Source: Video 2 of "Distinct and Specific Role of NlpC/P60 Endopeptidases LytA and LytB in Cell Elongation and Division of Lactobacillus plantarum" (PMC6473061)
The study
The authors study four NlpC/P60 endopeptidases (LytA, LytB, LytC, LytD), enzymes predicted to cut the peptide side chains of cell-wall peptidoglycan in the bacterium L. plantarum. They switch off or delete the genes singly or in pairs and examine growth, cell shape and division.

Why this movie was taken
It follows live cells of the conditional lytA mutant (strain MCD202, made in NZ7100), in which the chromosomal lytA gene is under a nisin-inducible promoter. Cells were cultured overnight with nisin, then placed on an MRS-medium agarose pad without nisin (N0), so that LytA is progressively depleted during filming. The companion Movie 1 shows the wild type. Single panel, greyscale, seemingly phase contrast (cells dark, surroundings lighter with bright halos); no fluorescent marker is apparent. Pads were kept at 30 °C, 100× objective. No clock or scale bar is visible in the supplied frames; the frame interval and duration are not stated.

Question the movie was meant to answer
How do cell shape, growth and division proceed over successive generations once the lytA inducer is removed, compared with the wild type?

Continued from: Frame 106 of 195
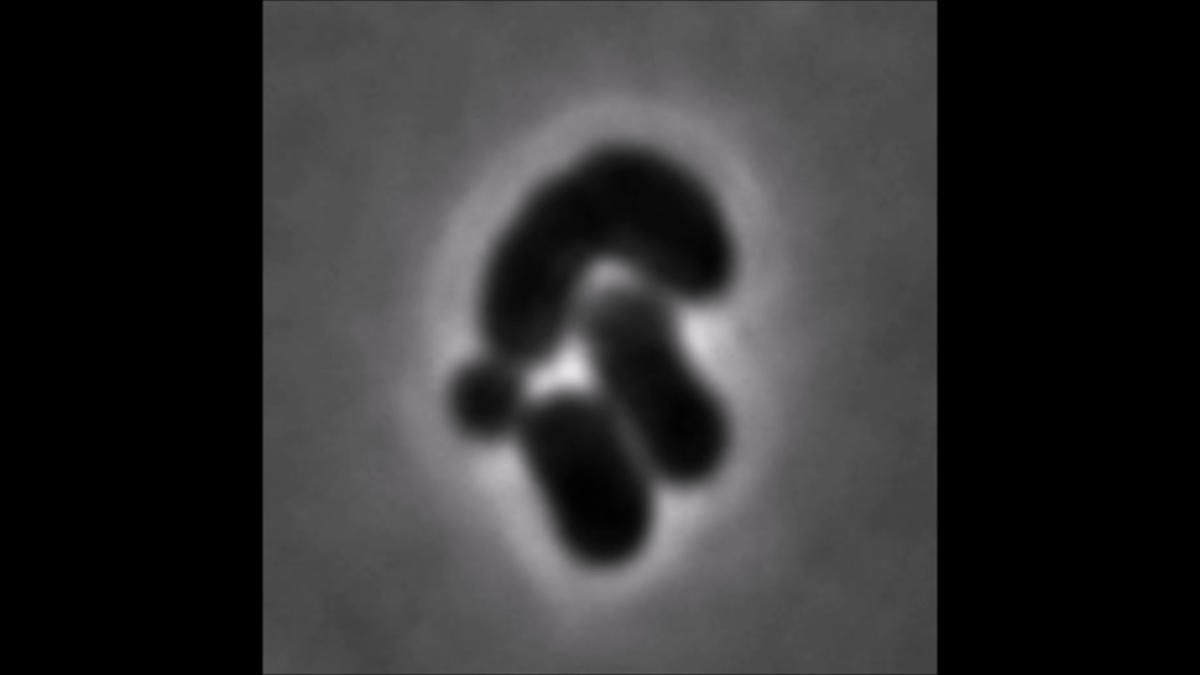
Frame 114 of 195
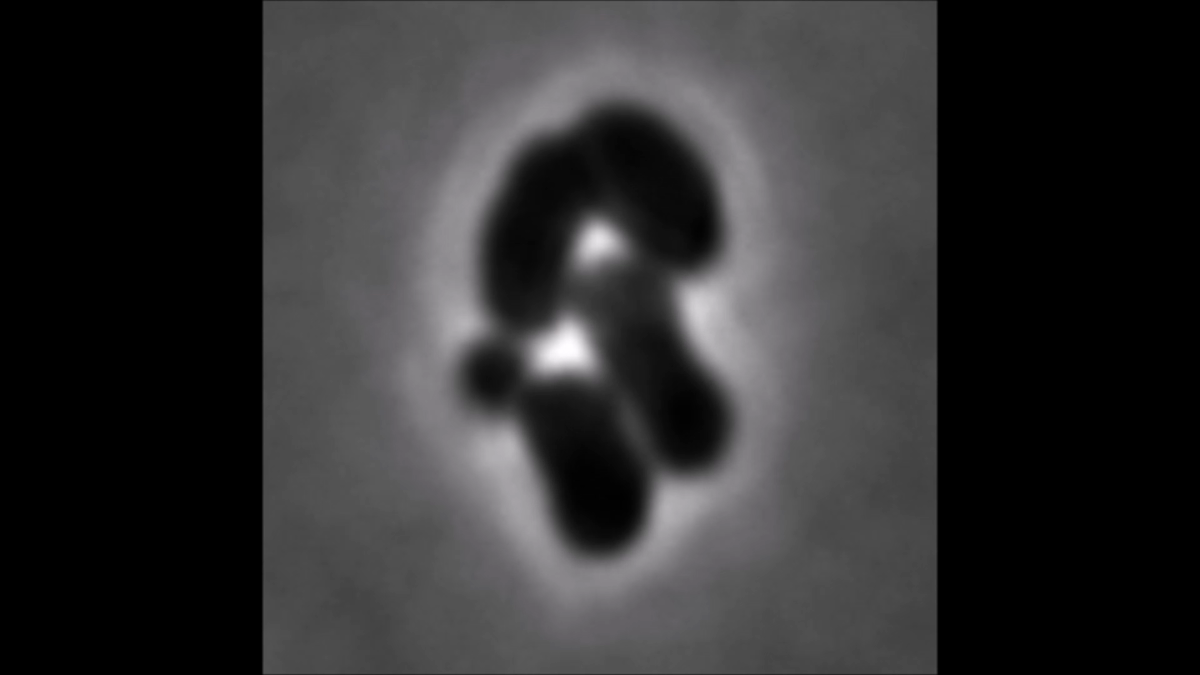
The upper cell has probably completed a septum near the middle of its remaining body and is starting to split there. The long-standing dent on its convex flank deepens into a cleft, and a faint paler seam now runs from it toward the inner angle. That supports the second-division reading over uneven sidewall growth alone. The two halves are similar in length, so central placement still works after the misplaced polar division.

The arch folds into a taller, narrower tent with straighter arms and a larger pocket of medium beneath. This repeats the lower cell's hinge-like division: hydrolases probably open the outer septal wall first, letting turgor round the freed poles. Some of the bending I blamed on confinement probably belonged to this division.

The inner daughter's pole pales again, again fitting tilt out of focus, so its length cannot be read. The outer daughter lengthens by about 6%, so its wall expansion has not slowed. The polar sphere stays attached and does not grow, consistent with an inactive minicell whose septal wall remains incompletely cut.

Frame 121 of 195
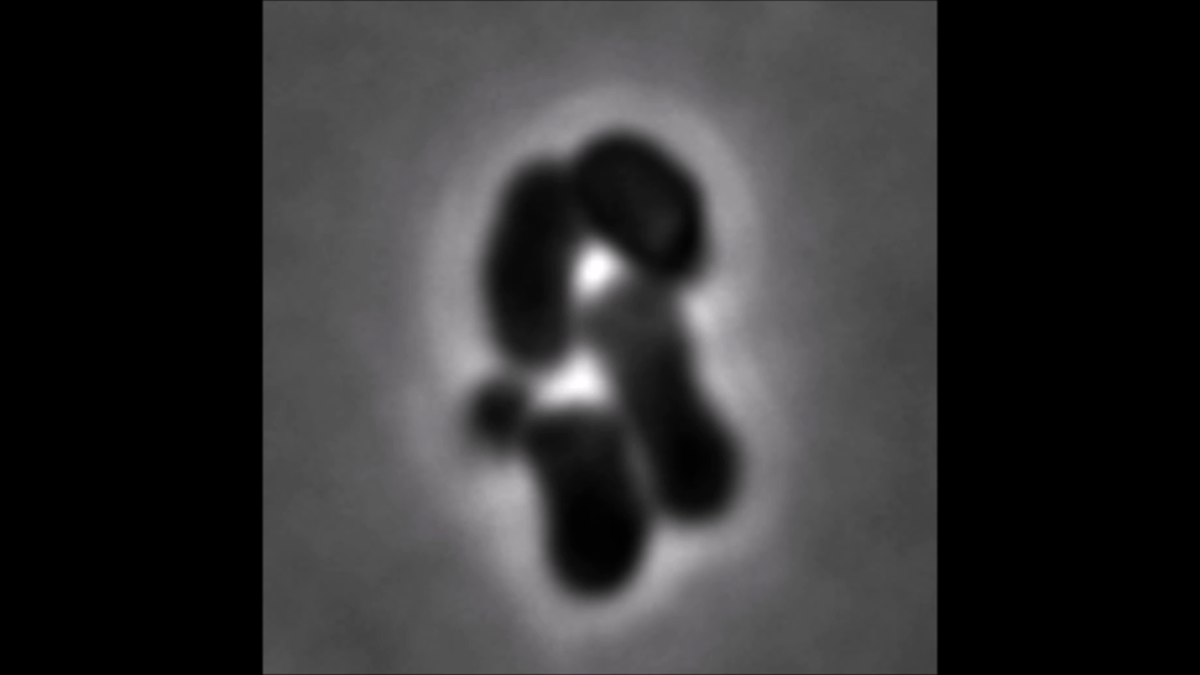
The upper cell's two halves are now separating into distinct daughters, which confirms the central division suggested earlier. The cleft cuts deeper from the convex side and each half shows a rounded new pole. The half bearing the sphere straightens and swings inward by about 10-15°, while the inner contact holds. Daughters lingering at their junction is not itself a sign of depletion: wild-type daughters in the companion movie also stay joined end to end while they elongate, and cell separation in this species depends mainly on another hydrolase, Acm2 (PMC3533731). What differs here is how far the cells bend and fold around the joint.

The other half looks shorter and broader, with a paler interior. It is probably tilting out of the focal plane over the inner daughter, whose pole below it is also paler; swelling from a weakened wall is a less likely alternative. Growth in a pinned cluster may be pushing cells over one another.

The outer daughter lengthens slightly and now bends near its inner pole, where it touches the sphere. That end also broadens and pales, so it too may be leaving the focal plane; uneven wall growth or contact could explain the bend. The sphere remains small and attached, still consistent with a minicell.

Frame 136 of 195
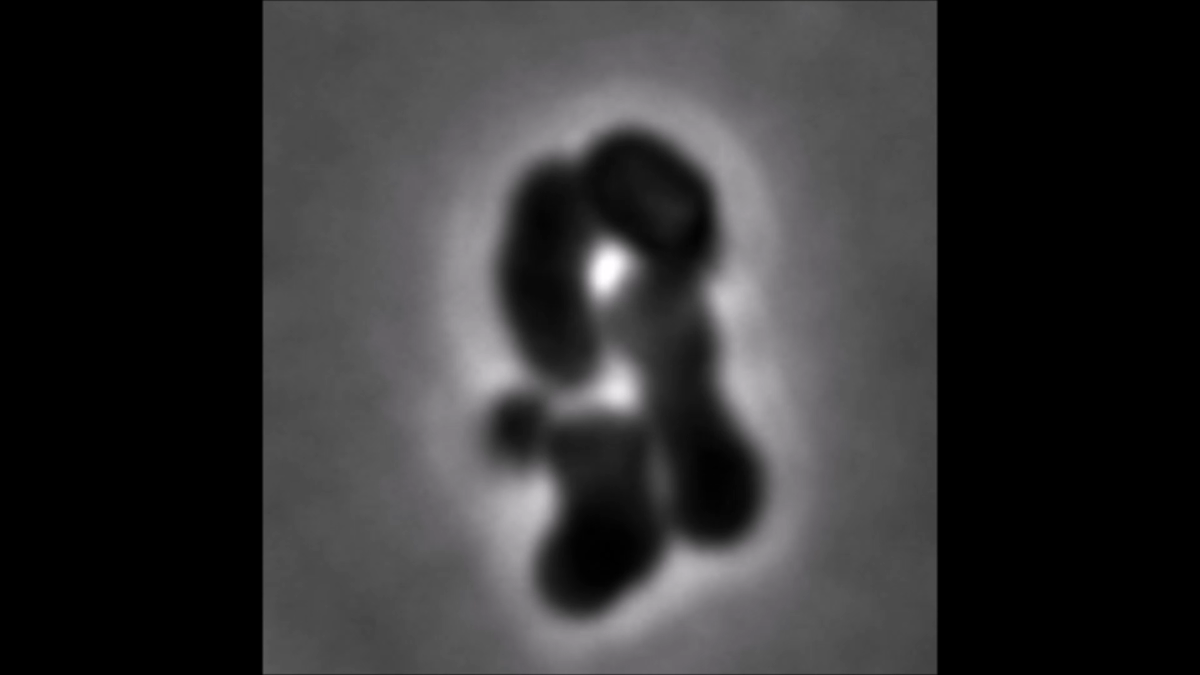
The outer daughter is losing its rod shape. Its bend deepens steadily until the cell looks like a boot: the flank facing away from its sister is strongly hollowed, and the end at their former junction swings outward. The bend now lies near mid-length, so placing it beside the sphere no longer fits. Earlier cells bent this way before dividing, but no seam or notch crosses this cell yet. Uneven sidewall growth is therefore equally plausible, perhaps because falling LytA leaves one flank slower to extend, with pressure from the neighbours adding to it.

The inner daughter also looks club-shaped, its focused end a little broader than its paler neck. Wall expansion may be becoming less even in both sisters, although tilt exaggerates the taper.

Above them, the straighter half of the upper cell lengthens slightly and curves inward, narrowing the lower pocket. Its pole edges away from the sphere, so their septal wall may be yielding. The sphere still does not grow, as expected of a minicell. Cells remain dark, with no sign of lysis.

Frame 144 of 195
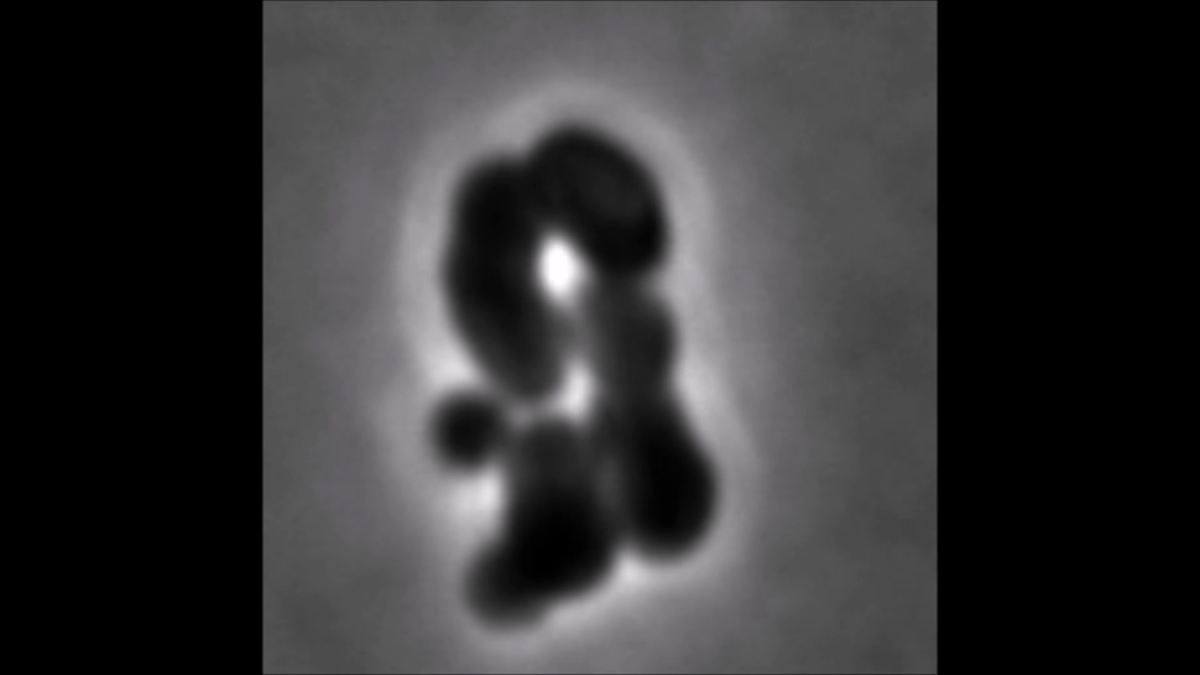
The outer daughter is probably starting to divide at its bend. The boot's toe, at the end near its former junction, has become a distinct lobe about one cell width across, with a shallow dip on one flank and the sharp bend opposite. That favours the division reading over uneven sidewall growth alone, but no seam is visible. If it divides here, the septum would be off-centre, perhaps giving a second undersized daughter after the polar sphere. A bulge where weakened wall yields to turgor remains possible.

The inner daughter gains a clearer waist on its outer flank, between its paler inner half and dark outer half. This could be a near-central division site, although tilt across the focal plane contributes to the contrast.

In the upper pair, the shorter half now looks longer, with a larger dark free pole, but the middle of its body stays pale. Wall expansion therefore continues, while tilt over its neighbour and swelling both remain open. Its sister bends more. The sphere is crisper from focus rather than clearly larger, and stands farther from neighbouring poles, so its last attachment has probably weakened. No cell shows lysis.

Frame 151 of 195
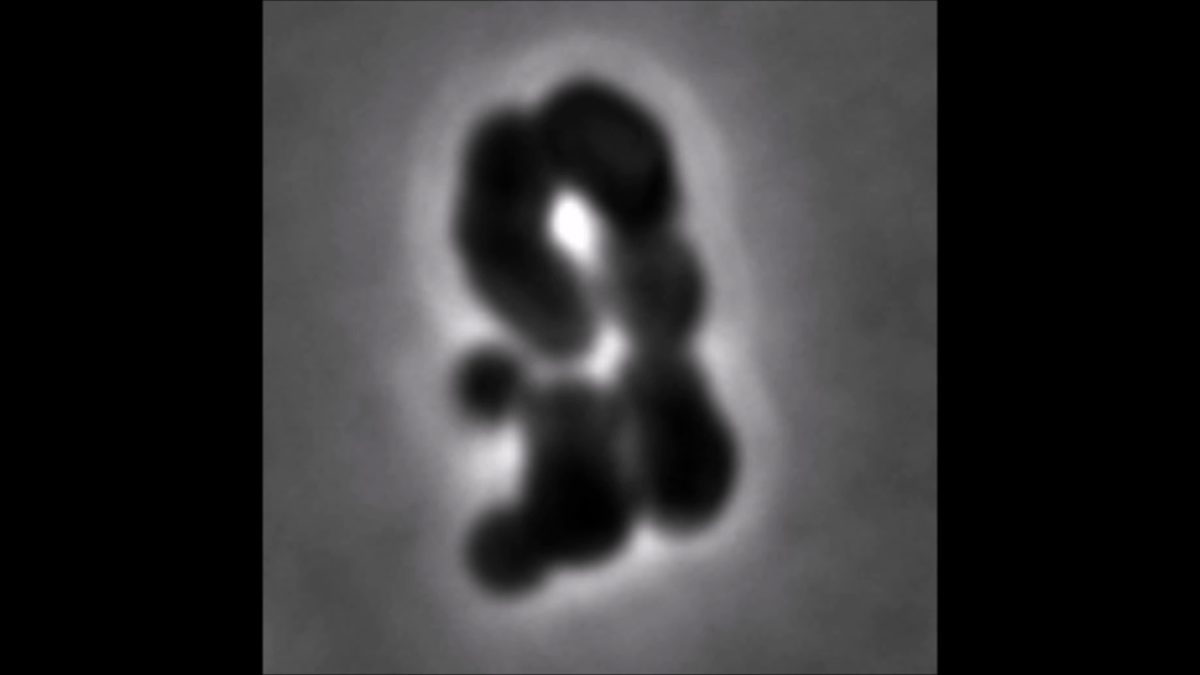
The outer daughter is now pinching off a second small, rounded compartment, at the end near its former junction. The lobe has become almost spherical, about 40% wider than the detached-looking polar sphere, and a sharper angle on one flank faces a dip on the other. This strengthens the off-centre division reading, although the neck is still broad and dark, so septum closure is unproven and a bulge of weakened wall remains possible. Two such compartments in sister lineages make a chance minicell less likely and probably point to disturbed septum placement as LytA falls. The wild-type movie supports this: its three divisions fall near mid-cell and none isolates a small compartment.

The inner daughter's waist also deepens, mainly on its outer flank, and its paler inner half rounds out. Tilt alone would not readily produce that notch, so it is probably dividing near mid-cell; site selection is therefore disturbed rather than lost.

The pocket between the upper cells widens and lengthens as the longer one bends slightly more. The first sphere does not grow, and no cell shows lysis.

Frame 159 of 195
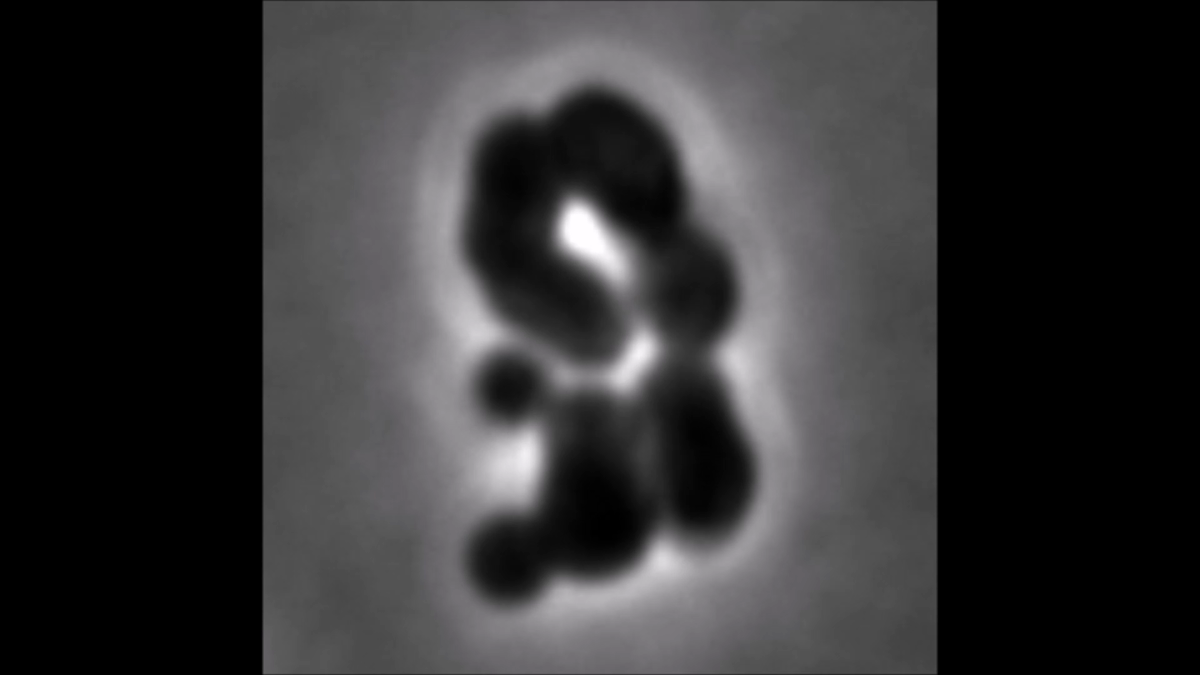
The inner daughter is now clearly dividing: its waist cuts in from both flanks, the neck becomes narrower and paler, and its inner part rounds into a near-sphere that bulges outward from the cluster. Turgor is probably shaping new poles as hydrolases open the septal wall, although septum closure is unproven. I called this site near mid-cell, but the rounded part now looks clearly shorter than its partner, so placement may be off-centre here too, unless overlap with the upper cell or tilt hides some of its length.

The outer daughter's end compartment becomes rounder and pushes slightly away from the body, with dips now on both sides of its neck. That favours a second undersized daughter over a simple bulge of weakened wall. It stays attached by a dark neck.

The longer upper cell bends more sharply near mid-length, with an angular outer flank. This could precede division or reflect uneven wall growth; no seam is visible. The first sphere still does not grow.

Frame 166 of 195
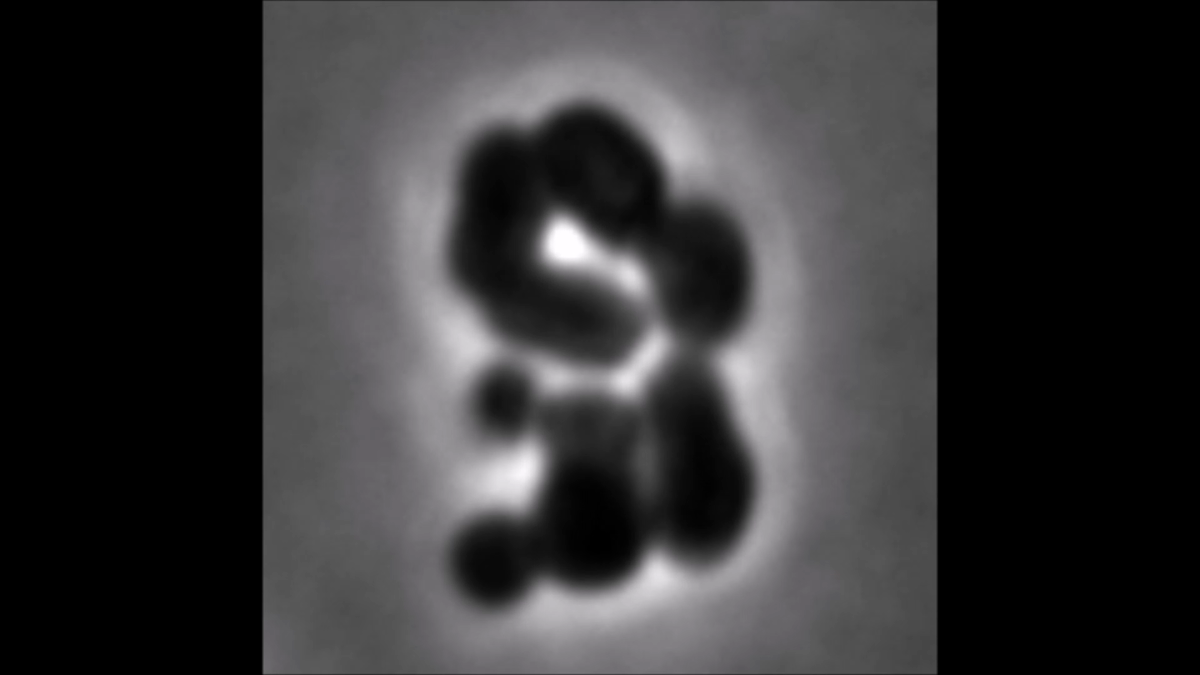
The inner daughter's rounded inner half is still growing. It has become an oval, clearly longer than before, while its outer partner lengthens by about a tenth. The oval has also pushed out from beside the upper cell, so overlap or tilt probably hid part of it; I may have overstated how off-centre that division is, although the halves still look unequal. They stay joined at a narrow, paler neck, which suggests slow septal splitting.

The longer upper cell also extends by roughly a tenth and folds more sharply near mid-length, swinging its free arm across the cluster. A division site there is increasingly plausible, but without a seam, uneven wall growth remains possible.

The outer daughter's end compartment moves slightly outward on a narrowing neck, supporting continued separation. At the opposite end, the paler region widens above a faint waist; this could be another division site or simply tilt. The first sphere still does not grow, as expected of a minicell. Growth therefore persists while cell shape and separation become less orderly.

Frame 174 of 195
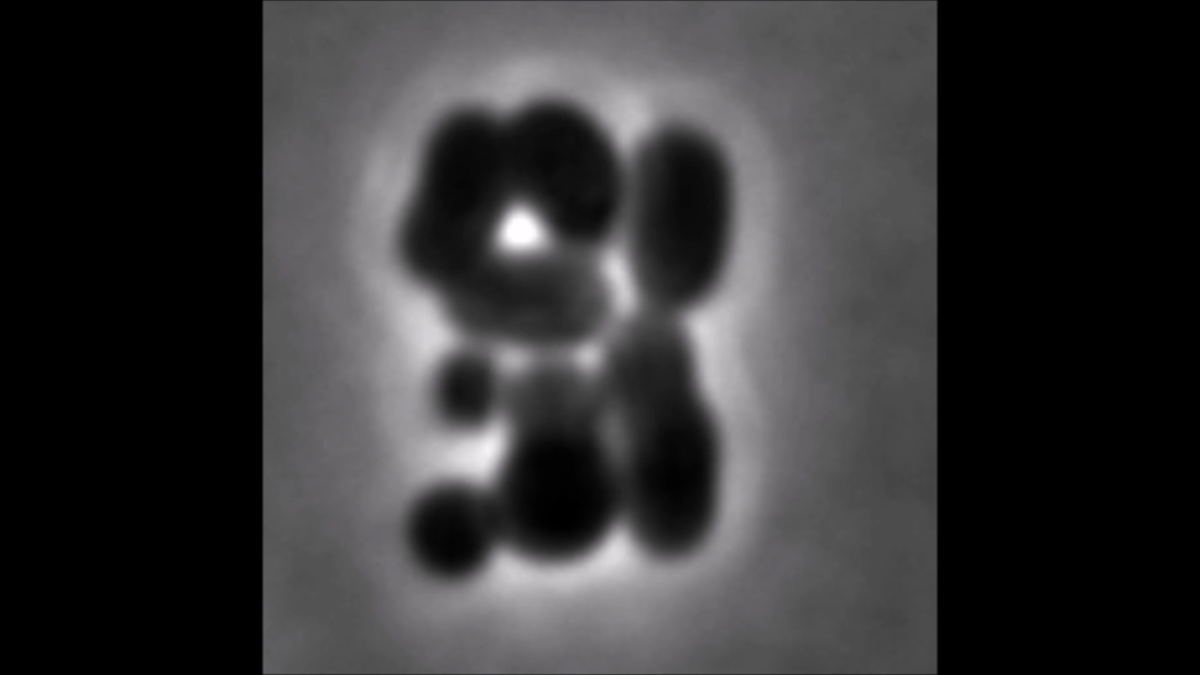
The inner daughter's division now looks close to mid-cell. Its rounded inner half has swung out from beside the upper cell and shows as a plain short rod, only moderately shorter than its partner, so my earlier off-centre reading was largely overlap or tilt. The halves remain joined end to end at a narrow neck, so they may still share septal wall. The partner also looks longer and has a new step on its outer flank beside a paler inner part, which could be an early division site or tilt.

The longer upper cell folds tighter, shrinking the enclosed pocket as its free arm meets the shorter cell. A dent on its outer flank now hints at division, though no seam shows.

The outer daughter's body broadens and rounds while its end compartment shifts outward on a thinner neck. Broadening fits weakened control of cell width as LytA falls, but tilt could mimic it. The first sphere still does not grow, and no cell lyses.

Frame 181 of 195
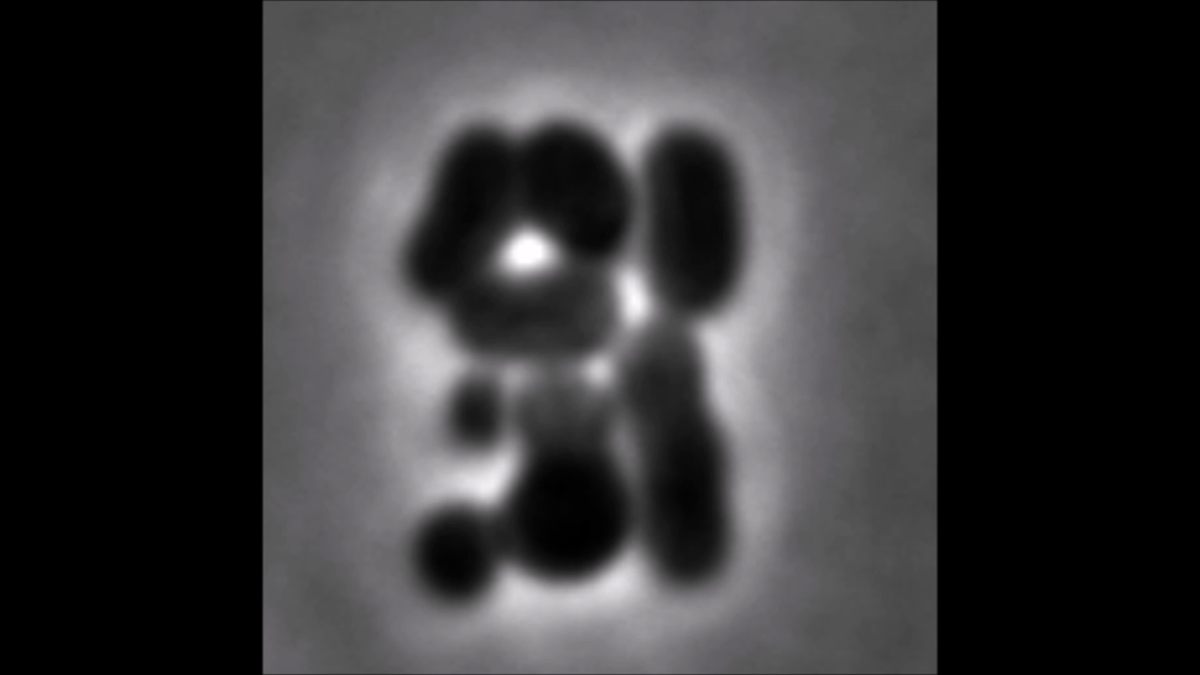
The longer upper cell is now probably dividing at its fold. The dent on its outer flank sharpens into a cleft, and its two arms now look like separate straight rods, one dark and one paler, with a rounded end emerging beside the cleft. This favours division over uneven wall growth alone, though no clear seam shows. Its older junction with the shorter cell also notches more deeply, consistent with continued slow septal splitting.

The outer daughter's body rounds almost into a sphere, about a quarter wider than the same cell was as a rod, with a sharper waist below its paler end. Ballooning under turgor where width control is weakening, perhaps from LytA loss, is increasingly plausible; a division site at the waist or tilt could contribute. Its end compartment stays attached, but the neck keeps thinning and is now grey rather than as dark as the cells, as expected if the septal wall there is closing and being opened slowly.

The inner daughter's outer half lengthens by about a tenth, but its flank step softens, which weakens my division-site suggestion there. Elongation thus persists alongside local rounding. The first sphere does not grow, and no cell lyses.

